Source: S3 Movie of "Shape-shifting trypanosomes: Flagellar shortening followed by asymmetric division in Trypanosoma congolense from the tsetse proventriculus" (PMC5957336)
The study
The authors dissect the proventriculus (the valve between foregut and midgut) from infected tsetse flies, release the trypanosomes into culture medium over glass coverslips, and follow their development in vitro. This stage is hard to watch inside the fly. They use live imaging, fixed-cell measurements, a fluorescently tagged flagellar protein and electron microscopy.

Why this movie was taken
It is part of the basic description of live proventricular cells over a long culture period. Three trypanosomes attached to the substrate are followed. The image is greyscale transmitted light with no fluorescent marker shown; the exact optics and the strain are not stated for this movie. Single panel, 468 frames, from T = 2 to T = 48 h after the start of culture, at 20°C (below the usual 27°C). If frames are evenly spaced, the interval is about 6 min; no clock is printed. Scale bar 10 µm. Bright round objects in the field are not identified by the paper.

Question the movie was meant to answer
What happens to the shape, attachment and number of individual proventricular trypanosomes over about two days in culture?

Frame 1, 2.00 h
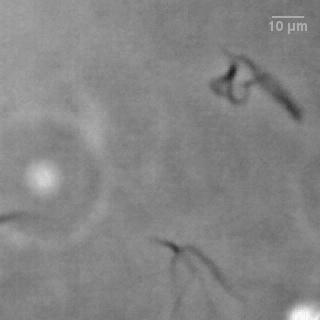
Proventricular *T. congolense* are long, motile trypomastigotes built on a corset of microtubules under the membrane. Each has a single flagellum running forward along the body, driven by an axoneme and stiffened by a paraflagellar rod. In the fly, they migrate from the midgut through the proventriculus to the mouthparts, where epimastigotes anchor to the proboscis wall by the flagellum, through hemidesmosome-like plaques, and divide while attached. The culture asks whether migrating cells released onto glass can settle, remodel and multiply without the fly, here at 20 °C, which probably slows events.

At 2 h the parasites are still slender and elongated, as expected of the migratory form. One near the top has a roughly 25 µm stretch of body, thicker toward its blunt end, beside narrow, bent loops that may be its own flagellum or a second cell. Below it, several thin limbs meet at a dark knot, the longest running about 35 µm. They could be several cells joined at a common attachment site or one cell thrashing about an anchor; faint limbs could also be blurred motion. Another slender cell enters from the side. A single frame cannot prove anchorage or locate the kinetoplast, so exact cell number and stage remain open.

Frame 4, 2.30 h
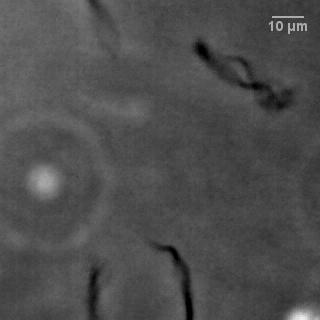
Attachment by the narrow flagellar end now looks convincing. The lower trypanosome keeps its fine tip at the same spot through 18 minutes while the rest of its body bends and takes up new positions. It is therefore tethered at one end with its axoneme probably still beating; a beat lasts well under a second, so frames minutes apart only sample it. This favours the single thrashing cell among my earlier readings of the "knot" and its limbs. Whether the bond is a mature plaque or looser, early adhesion cannot be seen.

The upper group is best read as two cells fixed close together: two thick, blunt bodies extend in opposite directions while their thin ends overlap around a persistent loop. One body straightens, then folds up, without leaving. A late-dividing cell is less likely but not excluded. With the lower cell, that makes the three attached parasites. Unattached slender cells appear in different places as they swim past, so any rise in number here would be traffic, not division.

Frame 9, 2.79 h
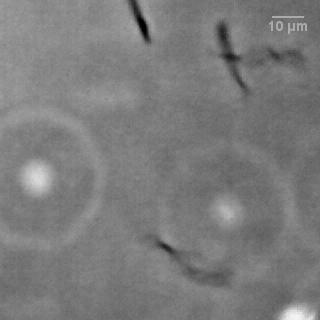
The two upper trypanosomes now look like separate cells, each tethered by its own thin, presumably flagellar, tip, with the tips about 15 µm apart. One tip stays below the crossing and the other just to its far side, while the thick bodies swing in opposite directions. By 2.69 h one body lies straight across the other's thin end. This weakens the late-division reading: in related trypanosomes the furrow runs from anterior to posterior, so daughters stay joined by their blunt ends, which here are far apart. The "persistent loop" was therefore probably just the gap between two overlapping thin ends, since it opens as the bodies shift.

The lower cell pivots by roughly half a right angle between 2.59 and 2.69 h without moving its tip. All three bonds thus withstand repeated bending, and blurred bodies suggest active beating beyond the anchor. The cells remain long and slender, with no visible remodelling or division; passing swimmers remain uncounted.

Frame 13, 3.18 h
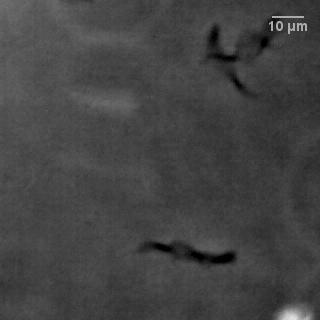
The three anchored trypanosomes keep working against their bonds without letting go. The lower cell holds its tip within a few micrometres while its body reaches at least 34 µm at 2.89 h, then doubles back at 3.08 h. From 2.89 to 3.08 h, bending is concentrated several micrometres behind the tip, with a fairly steady front stretch. Probably a length of flagellum, rather than just its point, lies against the glass, but the contact itself is unresolved.

Both upper tips also stay near their earlier positions while the bodies cross, fold into loops and extend again, supporting two separately tethered cells. The limbs that appear doubled or branched are most likely one beating body recorded in several positions, so they are not evidence of division.

The lower cell's shorter, thicker outline at 3.18 h probably reflects posture and image contrast rather than remodelling: all three remain elongated, with no lasting shape change. The free swimmer left by 2.89 h, so attachment here remains selective.

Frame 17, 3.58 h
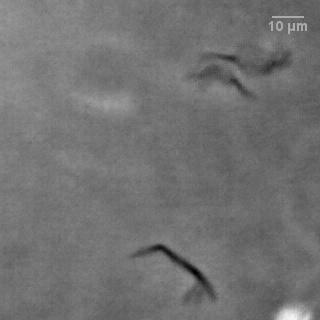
The two upper trypanosomes separate cleanly at 3.58 h: a narrow gap runs between bodies that crossed at 3.28 and 3.48 h. They lie antiparallel with their thin ends anchored, so the crossings were overlap rather than shared cytoplasm, which leaves the late-division reading very unlikely. At 3.38 h both bodies fold and blur without leaving.

The lower cell shows better where its adhesion holds. Its front 9 µm or so stays against the glass while the remaining 25 µm swings steeply aside, back almost into line, then partly out again. The cell passes through the same hinge point each time, whereas its fine tip drifts by about 2 µm. The firmest contact is therefore probably near this hinge, refining my earlier emphasis on the tip.

The roughly 34 µm length is unchanged, confirming that the shorter outline at 3.18 h was posture. Its faint forked rear end at 3.58 h is probably motion, since trypanosome division does not begin posteriorly.

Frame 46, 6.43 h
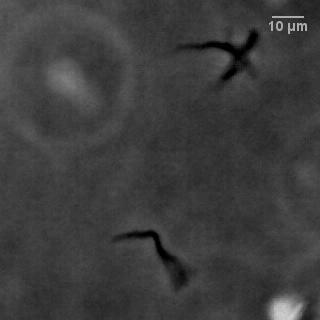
The anchored cells seem to be settling more firmly onto the glass. The lower trypanosome's straight front lengthens from about 9 to 12 µm, while the mobile part behind its hinge shortens from about 24 to 18-19 µm. The flagellum is probably adhering further back along the cell; slight forward sliding is an alternative, since the tip advances relative to the hinge. The rear also looks thicker and blunter, a possible first hint of remodelling, though focus, contrast and foreshortening could contribute. Its posture is nearly constant from 4.07 to 4.96 h, but blur and swinging at 5.94 and 6.43 h show it still beats.

The upper cells remain close and highly active, repeatedly crossing and folding. The hairpin at 5.45 h traces roughly 50 µm, favouring two overlapping cells over one. Because both tapered ends then point the same way, their antiparallel arrangement and exact anchor points are less certain than I stated. Other cells appear briefly and leave, so three residents remain, with no visible division.

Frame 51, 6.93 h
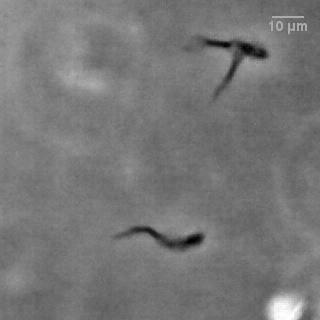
The lower trypanosome remains anchored by its front while its axoneme still drives the rear. Its tip keeps within about 2 µm, but the body swings from roughly in line at 6.53 h to a near right angle at 6.73 h and back by 6.93 h. The two faint rear positions at 6.83 h are probably one beating cell. The front bows slightly at 6.53 and 6.93 h, so my "12 µm stretch" is probably not glued along its whole length; contact could be patchy.

The rear is blunt and thick when sharply imaged at 6.73 h, so not just blur, and the cell now traces about 31-32 µm against 34-35 µm in the first hours. The loss is only about a tenth, so it may be the start of remodelling but needs to last before it counts.

The upper pair now lie side by side: two tapered ends roughly 15-20 µm apart persist while the bodies lash on the same side. The faint fork at one tip suggests that cell's grip lies behind a partly free flagellar tip. A swimmer visits at 6.73 h and is gone by 6.83 h; no division is visible.

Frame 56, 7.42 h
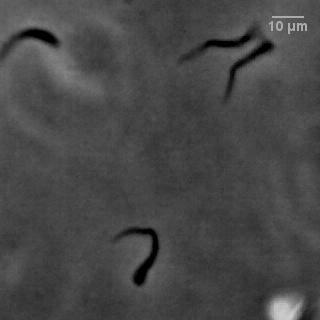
The upper pair are clearly two cells, now lying side by side: at 7.42 h a gap separates two parallel bodies, with both blunt rears on the same side and tapered tips about 19 µm apart. Because the nearer cell pivots on its bond, the antiparallel posture of 3.58 h and this one are two positions of the same anchored pair. From 7.12 h the nearer cell repeatedly bends at the same point, roughly 10 µm back, while its tip wanders a few micrometres. Its neighbour holds a longer front stretch, about 10 µm, nearly still while its rear lashes. Adhesion probably involves a patch along the flagellum, leaving the very front partly free.

The lower cell keeps its front nearly fixed while its rear swings well over a right angle between 7.02 and 7.42 h. Changing secondary bends suggest axonemal bending persists behind the hinge. It is now about 30-31 µm long in successive frames, down from 34-35 µm at the start, with a consistently club-shaped rear. A slow shortening and thickening is therefore likely to have begun, although flagellum and body cannot be measured apart.

Another trypanosome lies partly in the field at 7.42 h; its attachment is unknown, and no division is visible.

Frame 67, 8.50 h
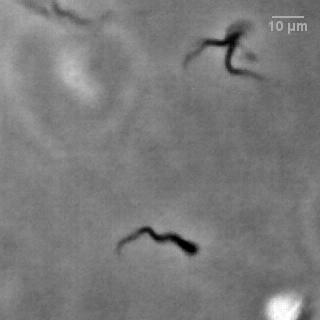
Adhesion now looks local enough to act as a pivot, with beating continuing on both sides of it. The nearer upper trypanosome shows this best: its bend about 10 µm behind the tip stays within 1-2 µm, while the thin front beyond swings through roughly a right angle and carries the tip about 14 µm. That tip cannot be the anchor, so my earlier reading of this cell as tethered by its tip was wrong; a short patch along the flagellum probably holds it. Its thick rear almost disappears at 8.30 h, probably because it lifts off the glass out of focus. Its neighbour keeps a longer front stretch in place, about 10 µm, while its rear lashes.

The lower cell's hinge likewise drifts less than its tip. Its rear alternates between straight and S-shaped postures, ending in several bends at 8.50 h, as expected if axonemal waves continue past the hinge. Its length, about 29-30 µm, now lies clearly below the 34-35 µm of the first hours and its rear stays club-shaped, so gradual shortening continues while it is attached. The visitor noted at 7.42 h did not settle there, and no division is visible.

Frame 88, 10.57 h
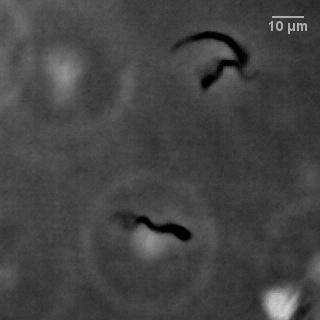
Adhesion in the lower trypanosome now also looks like a short pivot patch rather than a long glued front. By 10.57 h its front has become a faint fan starting just ahead of the hinge, probably because it beats free or lifts out of focus. The hinge moves less than 2 µm relative to the stationary debris, while the club-shaped rear swings from a right-angle bend at 9.19 h to the opposite side at 9.88 h and back. The unmoving stretch of the cell is about 7 µm, roughly half that of 5-6 h, so the wider contact I suggested at 6.43 h, if real, did not last.

After the same drift correction, the upper cells still pass through their earlier bend points, but at 10.57 h their tapered tips face outward and their rears overlap: antiparallel and side-by-side are both postures of pivoting cells.

The lower cell is about 30 µm long, where measurable, so the loss of some 4-5 µm since the first hours persists through many postures and is a real, slow shortening. Swimmers seen at 8.50 and 9.88 h do not settle, and no division is visible.

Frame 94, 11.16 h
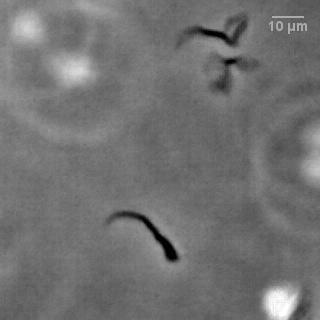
At least two of the three trypanosomes seem to be held by a short patch of flagellum while the axoneme bends the cell on both sides. The second upper cell shows this most directly at 11.16 h: only about 4 µm of it stays sharp and dark, while the front and rear blur into fans on either side. That segment is probably the part clamped to the glass, although the adhesion itself is not resolved. Its companion is different: nearly 10 µm of its front barely moves, so its contact may be longer, or its front may simply rest.

The lower cell supports the short-patch reading. Its front is a smooth arc at 10.67 h, carries short bends at 10.87 and 10.96 h, and is an arc again by 11.16 h, yet every posture passes through its hinge within about 2 µm. Bends about 7 µm apart continue into the body at 10.87 h, so the patch does not abolish bending behind it.

The upper tips keep facing outward while the rears swing, so the ring at 11.06 h is overlap, undone by 11.16 h. The lower cell is 28-30 µm long and club-shaped, holding its gradual shortening. No cell detaches, and no division or settlement is visible.

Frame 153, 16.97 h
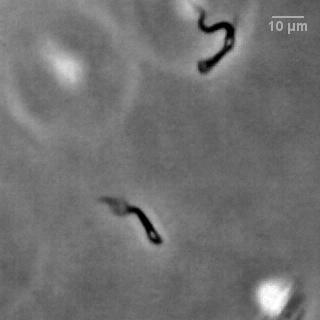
The lower trypanosome is now unmistakably shorter. Measured along its bends, it is about 24-27 µm long at 14-17 h, against 28-30 µm at 9-13 h and 34-35 µm at first, so a slow decline since about 6-7 h has continued, with a clear step near 14 h. Much of the latest loss is between hinge and blunt rear, now roughly 13-14 µm rather than 17 µm, so the body may be contracting. Flagellar shortening is also possible, but its beating front blurs too much to measure. A pale, refractile spot appears in the rear at 13.13 h and recurs in most later postures. It is probably thickened cytoplasm or a vacuole; its significance is unknown. The hinge stays put after drift correction, so adhesion persists during this change.

The upper cells increasingly overlap. At 15.99 h two tapered tips still project from the tangle, but at 16.97 h only one continuous outline, about 31 µm long, remains. It passes near both former attachment sites, so two overlapping cells are more likely than one, though departure of one cannot be excluded. A slender swimmer beside the lower cell at 15.99 h is gone by 16.97 h: a visitor, not a daughter.

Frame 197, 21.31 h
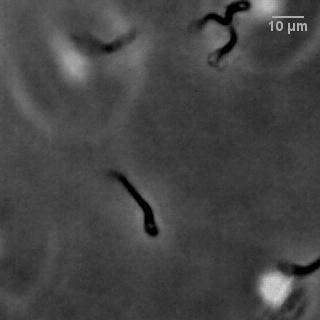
The shortened form of the lower trypanosome is holding while its axoneme still works. Its sharp outlines measure about 24-25 µm, within the 24-27 µm range of my last note, so the contraction persists but has not clearly advanced. The front alternates between smooth arcs (17.66, 18.45 and 20.62 h) and small waves or blurred fans (19.14 and 19.83 h), probably slower and faster beating. Every posture still passes within roughly 2 µm of the hinge after drift correction, so adhesion survives.

The upper attachment site retains two cells: separate thin tips project at 18.45 and 19.83 h, and at 21.31 h two blunt rears diverge, one with a ring-like pale area. This makes the departure I allowed for unlikely. The Y shape is best explained by overlap, since these were already separate cells. Pale rear spots occur in the upper cells too; they are small and come and go, so they cannot yet be counted as a lasting change, but all three residents share them.

Other trypanosomes appear more often from 19.14 h, but none demonstrably settles and no division is visible.

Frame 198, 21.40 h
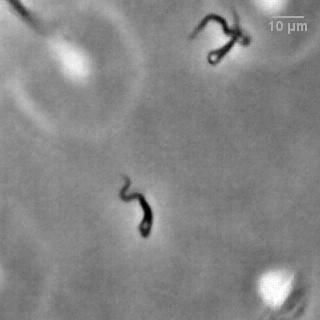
The lower trypanosome sends a wave along its front while its rear stays nearly in place, so its axoneme still bends the part ahead of the pivot. The straight front seen at 21.31 h is now an S-shaped, tapering stretch about 13 µm long. It joins the thick, roughly 14 µm body at the bend, which stays near its earlier position. Measured along its curves, the cell is about 26-27 µm long in both frames, so it has changed posture without shortening further. The thinner front probably owes much to the brighter image. Whether it is free flagellum or attached to a slender cell body cannot be seen.

The upper site shows two thin tips and two blunt rears, confirming two crossing cells. The pale area in one upper rear, and that in the lower cell, persist from 21.31 h; a vacuole or swollen flagellar pocket are possibilities. The cells elsewhere have moved or left, so no settlement or division is evident.

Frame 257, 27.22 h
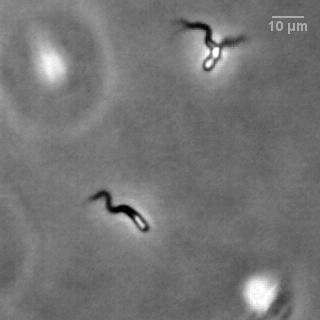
The most consistent change is a pale, refractile region that enlarges in the rear of the lower trypanosome. It is a roughly 1-2 µm spot at 21.40 h, elongates from 23.37 h, turns much brighter after about 25.5 h and spans about 4-5 µm at 27.22 h. Bright compartments also become regular in both upper rears, so all three residents change alike. The likeliest cause is a rear that grows thick enough to refract strongly as the cell becomes stouter, since it keeps a dark, continuous rim. A vacuole or stress swelling would look similar: cultured T. simiae, a close relative, also becomes shorter and stouter, but many cells are bloated after a day or more (PMC10337175).

The lower cell has shortened little further: smooth postures trace about 23-25 µm, bent ones up to 27 µm. Its front alternates between arcs and waves, while its rear sweeps only about 5 µm in these samples, far less than at 9-10 h. At 25.25 h the middle blurs into two positions between sharper ends, so the front may have a second, temporary contact. The hinge persists.

Two tapered ends at the upper site still indicate two crossing cells. The 21.40 h visitor has left, and no division is visible.

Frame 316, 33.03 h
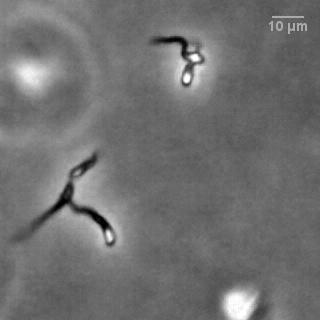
The three residents hold a compact, shortened form while their axonemes keep beating. The lower trypanosome traces about 22-24 µm, only slightly below my last range. Its pale rear compartment persists through every posture at about 4-5 µm, so it is probably a real feature of the thickened rear rather than passing tilt. It has stopped enlarging, which argues against runaway swelling; its identity stays unknown.

The upper pair are again countable: two blunt rears lie side by side at 28.20 and 32.04 h and cross or splay between. After drift correction, one cell's front bend returns almost exactly to its 27.22 h position, so its bond survives; the lower hinge stays within about 3 µm.

At 33.03 h a slender newcomer crosses the lower cell's front. It was absent at 32.04 h and spans about 37 µm, far longer than the resident, so it is probably a visitor, not a daughter, though two overlapping swimmers are possible. The contrast supports real shortening of the resident. Its attachment is untested, and no division is visible.

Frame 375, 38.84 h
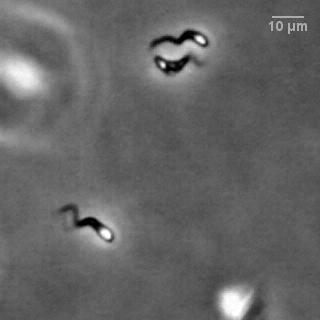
The three residents are holding a short, blunt-reared form, and none has detached. The upper pair lie apart at 38.84 h and can be measured singly, at roughly 21 and 19 µm; around 11-14 h they traced about 30 and 22-27 µm. Shortening is therefore shared, but has levelled off in the lower cell, which still traces about 22-25 µm. Whether flagellum, body or both contracted cannot be resolved.

The lower cell's rear now stays within 2-3 µm while its thinner front waves over about 10 µm, the reverse of early culture. Its postures converge about 8 µm from the rear, where the hinge was earlier 13-14 µm away. The gripped place on the glass has moved only about 2 µm since 8 h, so the cell has drawn its rear toward a nearly fixed site, or shifted forward over it. Its pale compartment grows rounder and larger, by about half in area since 33 h. By contrast, one upper cell keeps its front almost still while its rear swings, so contact probably differs between cells.

The slender newcomer had gone by 34.01 h, confirming it as a visitor. In the neighbouring upper cell the rear shows two pale spots with a slight pinch between them at 38.64 h, when it lies clear of its companion. That could be the start of a subdivision, but no division is visible.

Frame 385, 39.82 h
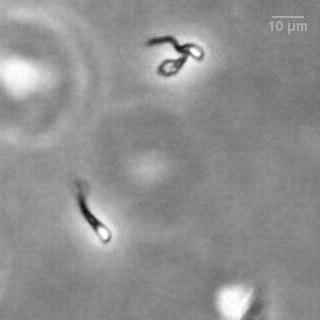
The neighbouring upper trypanosome is starting to look subdivided. At 39.13 h and again at 39.53 h it lies clear of its companion, and its thick rear carries two pale compartments in tandem, separated by a dark narrowing, within one outline. At 39.23 h the hind compartment blurs while the one ahead stays sharp, as if the cell were already flexible at that point. Two vacuoles or a kinked rear remain possible, and the crescents and closed rings between these frames are probably the rear folding back at the narrowing. No separation is visible.

The lower trypanosome is beating strongly around an anchor that now seems to lie close to its rear. Its thin front sweeps through well over a right angle between 39.04 and 39.33 h, carrying the tip about 26 µm, while the blunt rear stays within about 3-4 µm and tilts only moderately. The postures still converge 6-8 µm from the rear. A free rear should recoil against such swings, so this favours a nearby grip over a merely stiff rear, though the contact is unseen. Its length remains about 21-23 µm.

The farther upper cell does the reverse: its front stays within about 4 µm while its rear folds inward at 39.33 h and points outward at 39.53 h. All three cells stay attached.

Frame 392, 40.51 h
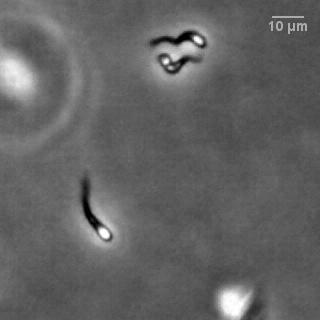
The neighbouring upper trypanosome keeps its subdivided rear: two pale compartments with a dark narrowing between them persist through the interval. They show at 40.12 h, when the cell is fairly straight, at 40.32 h, and again at 40.51 h, when it is hooked and lies clear of its companion. A region pinched only by bending is therefore unlikely. The compartments lie in tandem inside one continuous outline of about 17 µm, with one visible tapered end. The hind one blurs at 40.22 h while the part ahead stays sharp, so it swings semi-independently. An early stage of unequal division fits best; two vacuoles with a weak zone between them are not excluded, because nuclei, kinetoplasts and a second flagellum cannot be seen.

The farther upper cell folds its rear toward its neighbour at 40.42 h and reopens by 40.51 h while its front holds, so it remains anchored there. The lower cell still measures about 23 µm, and its tip sweeps some 17 µm between 40.02 and 40.51 h while its rear keeps within about 2 µm, supporting a rearward grip. Its forked front at 40.42 h is probably beating. No completed division or detachment is visible.

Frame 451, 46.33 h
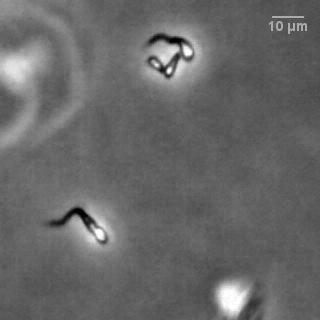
The neighbouring upper trypanosome is probably dividing into two unequal parts. Its rear lobe, about 5 µm long, now swings on the dark waist as if on a flexible junction: it folds to either side from 41.30 h, and between 42.58 and 43.17 h it blurs into several positions while the longer, tapering part stays sharp. That suggests the lobe is moved by its own beating, perhaps from a short new flagellum too fine to resolve, though passive swinging is possible. At 41.89 and 44.65 h the lobe looks detached, yet it lies end to end with the longer part again at 43.37, 44.36 and 46.13 h within an 18-19 µm cell, so a thin bridge probably still joins them. Late, asymmetric division is the leading reading; two vacuoles with a weak zone between them would explain the independent motion poorly.

The farther upper cell holds its front while its rear swings. The lower cell, about 24 µm long, waves its front while its rear stays within 3 µm; its pale compartment looks slightly narrowed at 46.33 h, too recent to interpret. Slender swimmers disturbing the upper pair at 45.34 h are gone by 46.33 h, so they are visitors, not offspring.

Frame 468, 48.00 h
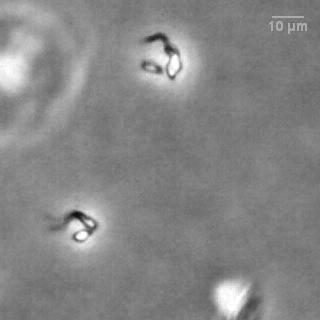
The lower trypanosome now probably follows its upper neighbour into asymmetric division. A second pale compartment appears ahead of the first at about 46.4 h, a clear waist separates them by 46.72-47.01 h, and the rear lobe hinges sideways at 47.31 h. At 47.41 and 47.80-47.90 h the lobe blurs while the front and middle stay sharp, and by 48.00 h, about 5 µm long, it is folded back beside the longer, flagellum-bearing part. So this cell goes from a single rear compartment to a loosely hinged lobe in about an hour and a half. The independent swing means the grip must lie ahead of the waist, not in the rear itself.

The neighbouring cell hinges repeatedly at its own waist and its lobe blurs alone at 47.31 h. At 48.00 h that lobe looks almost separate, but the longer part overlaps the farther cell, so a thin bridge could be hidden. The pale compartments are probably the thickened bodies of two unequal daughters rather than vacuoles. In T. brucei from the proventriculus, division also gives a long and a short cell (PMC3384477), and cultured T. simiae shortens first and then yields a smaller daughter (PMC10337175).

The farther cell remains anchored without a clear waist. After two days, none of the three residents has left; two appear bipartite, but completed separation and a second flagellum are not shown.

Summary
Proventricular *T. congolense* are long swimmers whose axoneme bends a microtubule-stiffened body. At 2 h three were already held to the glass, probably by part of the flagellum. The lower cell was about 34-35 µm long and pivoted on its bond while both ends beat. All three stayed near their sites for 46 h, while swimmers came and went.

The lower cell shortened gradually from about 6-7 h, to 28-30 µm by 9-13 h, 24-27 µm by 14-17 h and 22-24 µm by 33 h, then levelled off. Its place of grip on the glass hardly moved, while the part behind it shrank from about 24 to 8 µm. The upper pair were about 30 and 22-27 µm at 11-14 h and 21 and 19 µm at 38.84 h. The rears became thick and blunt, with pale compartments enlarging from about 23 h. A lasting waist appeared in one upper cell from about 38.6-39.1 h and in the lower cell from about 46.7 h, each setting off a short rear lobe that swings independently: probably late asymmetric division. Flagellum and body could not be measured separately here; in work with a tagged paraflagellar rod, the rod of cultured *T. congolense* shortened by about 30%, before division into a small daughter (PMC10337175).

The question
The movie answers the question partly. Shape is clear: slender cells become short and blunt-reared, seen by comparing 2-6.43, 11.16 and 33.03 h. Attachment is also clear: the residents neither leave nor stop beating, although the adhesion itself is unresolved. Number is uncertain. Three residents persist, and two become bipartite (39.13-40.51, 41.30-46.13, 46.72-48.00 h), each probably producing one long and one short daughter. At 48 h the upper short lobe looks almost separate, but overlap could hide a bridge, and the lower lobe is still folded against its parent. Division is therefore the leading reading, without proof of completed separation, and three cells cannot show how common it is.

Times assume even spacing from 2 to 48 h. The companion movie of the same field, captioned 2-14 h, shares nearly all its frames with the first part of this one; under its caption a frame labelled about 19 h here would fall near 12.5 h. The order of events is safe, but the early hours and rates may be stretched.

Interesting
1. Adhesion acts as a local pivot, with beating on both sides, in the lower cell and one upper cell (8.50-11.16 h; fairly sure). The farther upper cell instead keeps about 9-10 µm of its front still to the end, so contact may be longer there. Interference reflection or electron microscopy, with high-speed imaging, would show where the bonds form.

2. Shortening is largely done about a day before the first waist (sure of the order, less of the interval, unsure of any causal link). Remodelling may be a prerequisite for division. The tagged flagellar protein could show how much is flagellum; blocking either step would test dependence. Cooler culture may have slowed both.

3. The short rear lobe shows no visible flagellum, yet it blurs while the rest of its cell stays sharp (42.58-43.17 and 47.41-47.90 h), which favours a daughter with a very short new flagellum over a passive bulge or stress vacuole (moderately sure). In the authors' phase-contrast movie of dividing cells, mother and daughter bodies are both bright, so the pale compartments are probably thick cell bodies. Labelling DNA, basal bodies and flagella would settle this; following it past 48 h would show whether the lobe detaches and survives.

